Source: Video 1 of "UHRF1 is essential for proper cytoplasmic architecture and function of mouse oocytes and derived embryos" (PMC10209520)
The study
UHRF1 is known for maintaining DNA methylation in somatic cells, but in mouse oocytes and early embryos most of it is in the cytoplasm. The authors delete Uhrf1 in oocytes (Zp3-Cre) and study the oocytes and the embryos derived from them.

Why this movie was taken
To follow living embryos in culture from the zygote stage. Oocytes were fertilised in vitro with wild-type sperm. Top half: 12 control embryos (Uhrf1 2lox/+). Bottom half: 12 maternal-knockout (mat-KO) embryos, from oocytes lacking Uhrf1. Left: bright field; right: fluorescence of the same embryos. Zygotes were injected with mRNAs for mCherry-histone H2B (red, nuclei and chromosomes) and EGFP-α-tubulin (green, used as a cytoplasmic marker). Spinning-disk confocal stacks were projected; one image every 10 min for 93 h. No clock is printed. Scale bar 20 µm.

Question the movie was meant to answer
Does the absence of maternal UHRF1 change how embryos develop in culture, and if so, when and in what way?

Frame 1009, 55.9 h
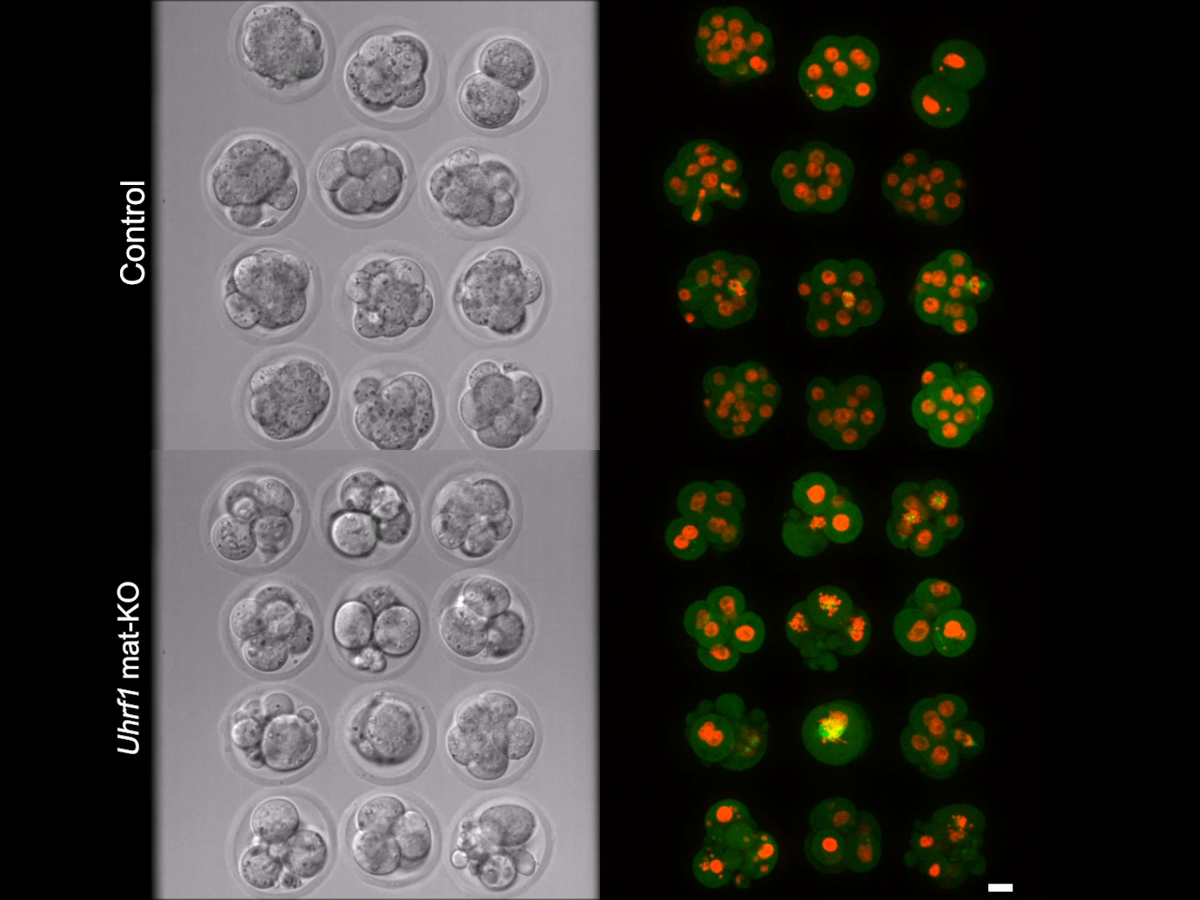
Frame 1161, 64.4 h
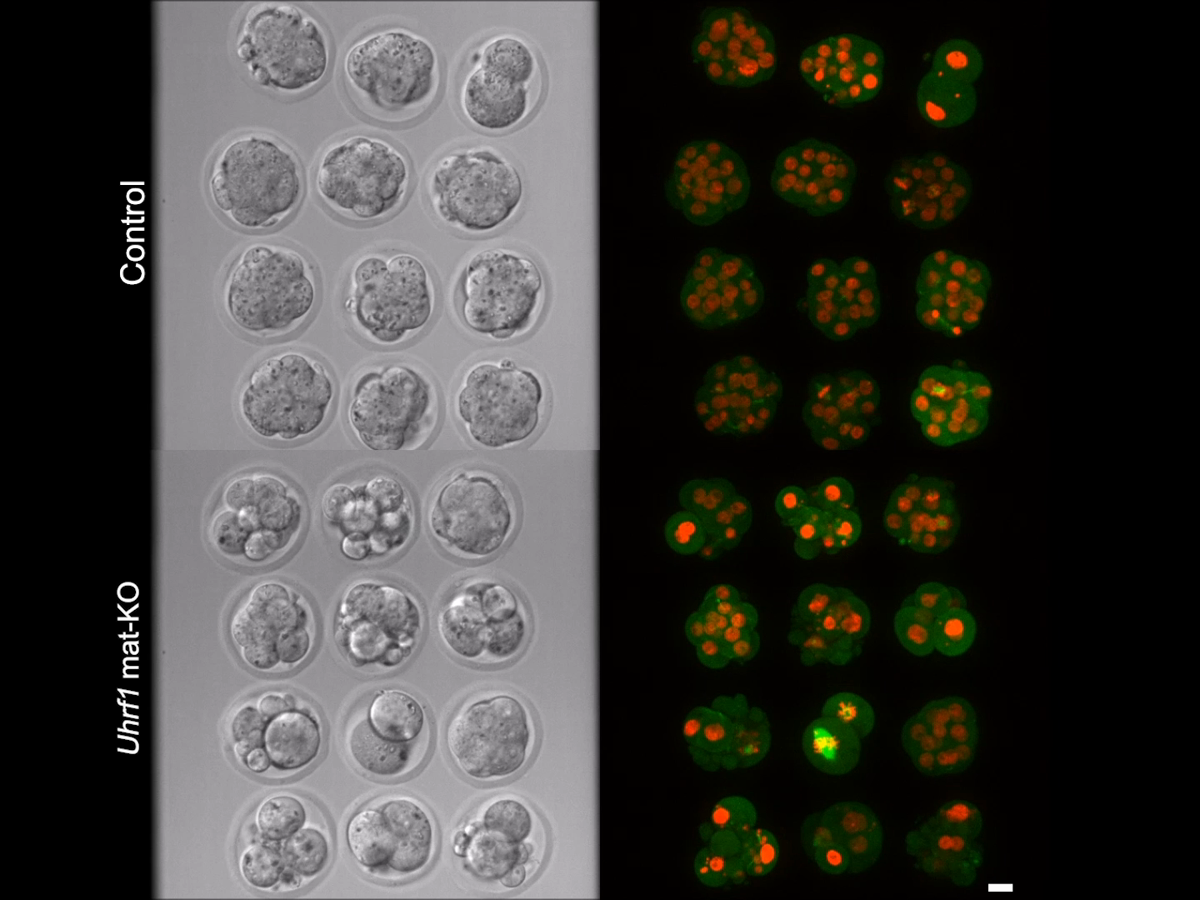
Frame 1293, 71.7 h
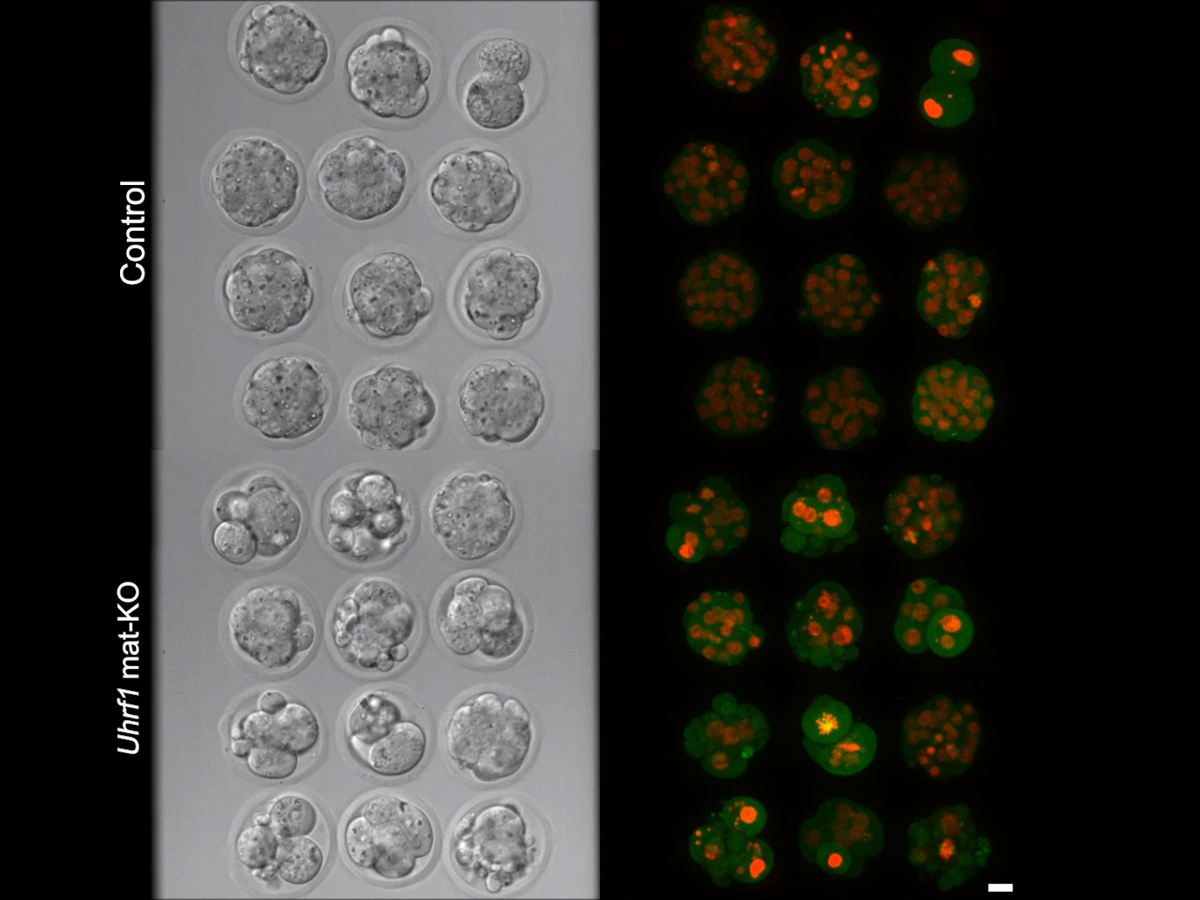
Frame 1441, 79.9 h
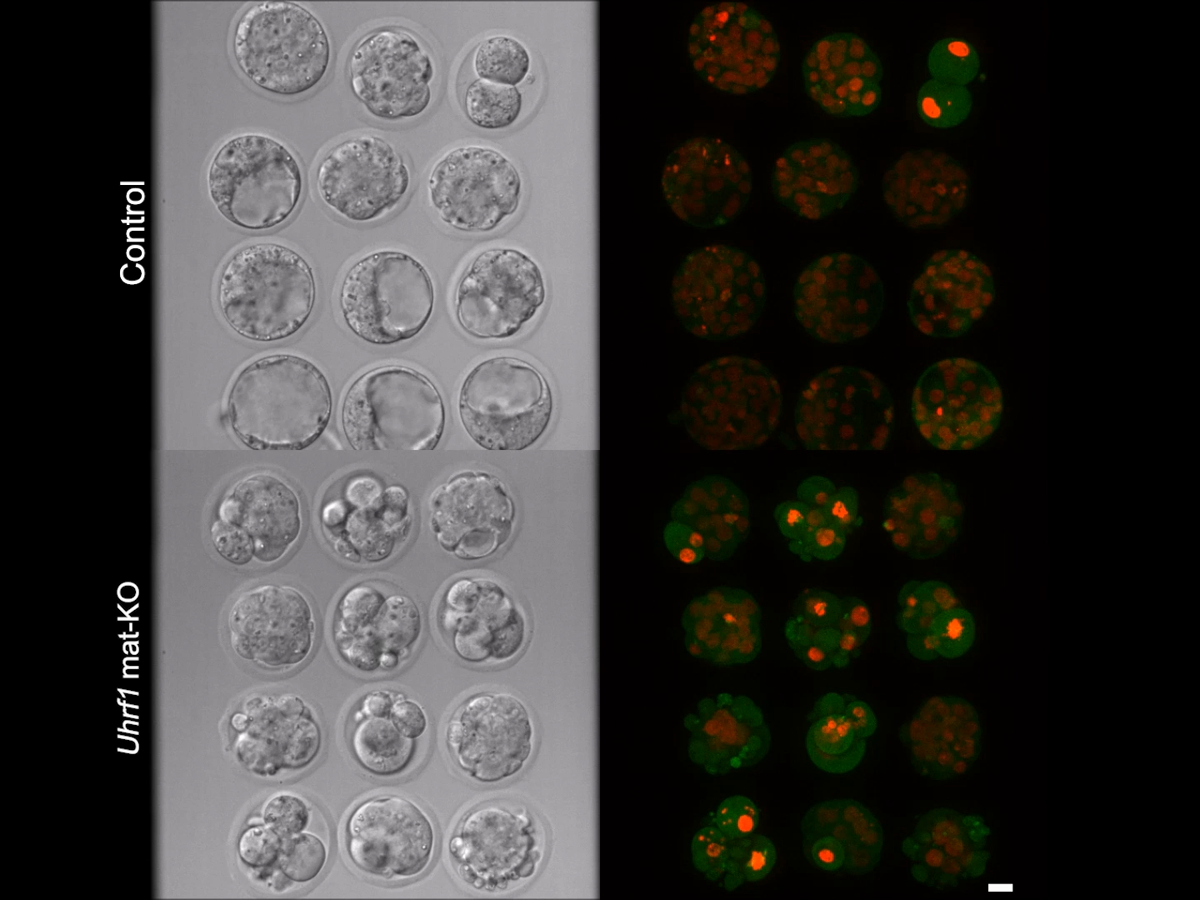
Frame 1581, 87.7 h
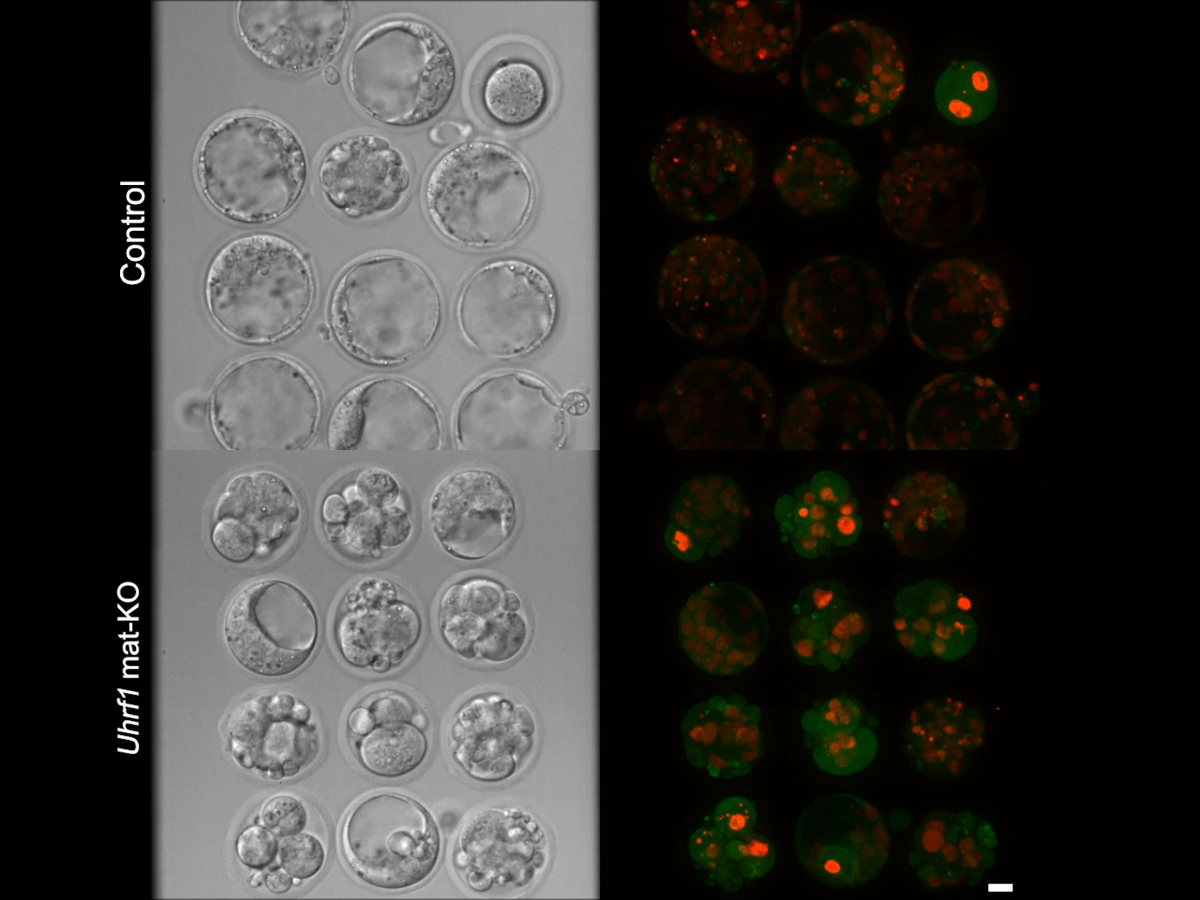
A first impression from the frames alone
Cells that stop dividing keep EGFP-tubulin as well as H2B, while dividing neighbours lose both. Seen: from about 53 h the undivided or lobed-nucleus cells have a brighter tubulin cytoplasm than siblings in the same embryo. The arrested control stays bright to 93 h while developing controls fade strongly by 74-85 h. Known: cleavage without growth splits the chromatin pool but should not lower cytoplasmic concentration. My earlier explanation, reporter sharing among cells, can account for part of the H2B loss but not the tubulin loss. Inference: reporter clearance (protein turnover, mRNA decay or loss of translation) may be coupled, cell by cell, to cell-cycle or developmental progress, so failed cells may keep a more zygote-like proteome. The arrested control shows this does not depend on genotype. Simpler causes are thicker cells in the projection, blastocoel thinning and unequal inheritance of reporter.

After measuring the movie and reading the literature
Some stalled embryo cells keep injected fluorescent tubulin
In three hand-picked mouse embryos, one cell that failed or stopped dividing kept its injected green tubulin at a steady level for days while its dividing sisters lost about 40 to 55 percent, and one arrested normal embryo also kept it while eleven developing ones lost most of theirs.

What could not be tested comes first: there are no raw stacks, no way here to separate synthesis from decay, no experimental block of division, and no census of every stalled cell.

Zygotes received mRNA for two fluorescent proteins once and were watched for four days. Green tubulin rises until about 20 h and is roughly level at the two-cell stage. One control divides once, with chromosome fragments left between its nuclei, then stays two-celled. Its green is flat for 66 h (42.5 +/- 1.1), while all 11 developing controls are falling at 60-74 h and all are at or below 0.35 of their early level at 85 h. Bleaching or drift cannot produce that. Thinning around the blastocoel helps late, but the fall starts earlier, without growth in projected area.

The same split was tracked in three knockout embryos, chosen because a cell looked bright. In two, a two-cell blastomere failed cytokinesis. It had been equal to its sister (1.00-1.05) or dimmer (0.87), and was about 1.5 times brighter by 70 h. The third, which the reader did not list, is the best: the small cell of an unequal first division never divides again. It starts equal (0.99), holds its size and level, and reaches 1.78 times its sisters, which fall from 41 to 23. The projection is not cleanly a maximum one, so overlap had to be considered; but the small cell did not jump when it moved over its sisters nor fade as they did. Two control embryos also contain bright cells, whose histories I did not trace and do not count.

Several measurements go against a general rule. The second failed cell re-enters mitosis at about 75 h, and all three tracked cells fade late. All seven non-compacting knockout embryos lose 21-43% by 80 h. Nucleus number does not predict retention within either group. Nucleated cells of fragmented embryos fade although they scarcely develop. One very bright developing control had lost nothing by 71 h. So the retention is real in the cells counted, but 'stopping division preserves the reporter' is too broad; metabolic or developmental state fits better. Shutdown of turnover, continued translation of the injected message, and clearance tied to progress remain unseparated, and a zygote-like proteome is untested.

The paper uses tubulin as a cytoplasmic marker and reports no intensity, though Figure 1A shows the bright arrested control. The nearest paper opened shows maternal fluorescent protein persisting in polar bodies. What remains is the comparison of stalled with dividing sisters. Its main use is as a warning: late reporter brightness can mark stalled cells.

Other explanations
1. THICKNESS OR OVERLAP IN THE PROJECTION. Partly real. The zygote profile is flatter than a sum projection predicts near the edge (0.85 of mid-level) but rises 1.26-fold centrally, so it is not cleanly a maximum projection; small fragments can be dimmer than a big cell (40-50 v 54-70). Against: cell (d) is small, constant in radius, and rose only from 41 to 43 when it moved over its sisters at 34-44 h, where an additive projection should jump; it stayed level as the mass beneath faded. Cell (b) protrudes beside its sisters. About 10% as the whole cause; it may inflate (b) and (c).

2. UNEQUAL INHERITANCE. Against: two-cell ratios 0.87, 1.00-1.05, 0.99. Not tested for the control mosaics. Under 5% for the tracked cells.

3. BLEACHING or lamp drift. The arrested control is flat in the same movie for 66 h. Under 5%.

4. BLASTOCOEL THINNING or growth. Projected embryo area does not rise from 28 to 74 h while green about halves; thinning adds later.

5. DISPLAY SATURATION or bleed. Uncorrected green gives the same result. H2B is saturated, so its retention is seen but not measurable.

6. METABOLIC SHUTDOWN in stalled cells, neither making nor degrading protein: about 35-40%. PERSISTENT SYNTHESIS balancing decay: about 30%. These and clearance coupled to the cycle (20%) are not separable here. Cell (c) later condenses its chromosomes, so it was not dead.

7. WATER LOSS concentrating protein: possible for fragments and late pyknotic cells; cell (d) kept its radius at 50, 67 and 80 h.

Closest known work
NEAREST, PMC6590263 (opened): mouse embryos with transgenic EGFP-Tuba and H2B reporters. It cites gradual degradation of maternal proteins, yet its own maternally derived H2B-EGFP did not change significantly; polar bodies kept intense maternal signal. SAME: a non-dividing sister compartment retains maternal fluorescent protein. DIFFERENT: transgene, polar body, no stalled blastomere compared with dividing sisters.

PMC10347836 (opened): pooled proteomes; maternal proteins slowly degraded, rate modelled as constant over development. DIFFERENT: no single cells, no arrest.

PMC6972754 (opened) and PMC5945782 (opened, a check, no keyword match): H2B-mCherry mRNA imaging with segregation errors, mouse and bovine; no reporter intensity in the passages returned.

PMC8855302, PMC7530992 (abstracts): mRNA clearance dependent on zygotic genome activation, a possible general mechanism. PMC6826278 (abstract): a maternal protein removed by the proteasome. Not opened.

LEFT AS NEW: within-embryo divergence of an injected reporter between a stalled blastomere and its dividing sisters (3 embryos). Nine searches of open literature found no such comparison; closed papers were not searched.

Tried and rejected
Nucleus count as predictor: no correlation within controls or KOs at 55.6, 63.6 or 70.6 h; counts from projections are crude.

Anucleate fragments as a control (hand-placed discs, not tracked): row 2 middle KO, 57 h fragments 46-48 v cells 30-57, 80 h 47-52 v 25-30. Row 3 left, 46 h 40-50 v 54-70; 57 h 39-52 v 52-56; 70 h 57 v 37-40; 80 h 28-39 v 24-36, overlapping, so no clean crossover. Row 4 left, 57 h 52-62 v 45-52; 70 h 50 v 30, where the nucleated cells are themselves poorly dividing and yet dimmer. Suggestive that cytoplasm without a nucleus keeps reporter, but also evidence that stalling alone does not secure retention. Not relied on.

Whole-embryo medians of controls row 3 right and row 4 right are noisy and are kept in the ranges, including values above 1. Discs for control row 1 middle in a check, and one in a check (frame 1201, 16.8), fell on background or off the cell and were discarded. H2B rates: saturated. Movie 2: no fluorescence.

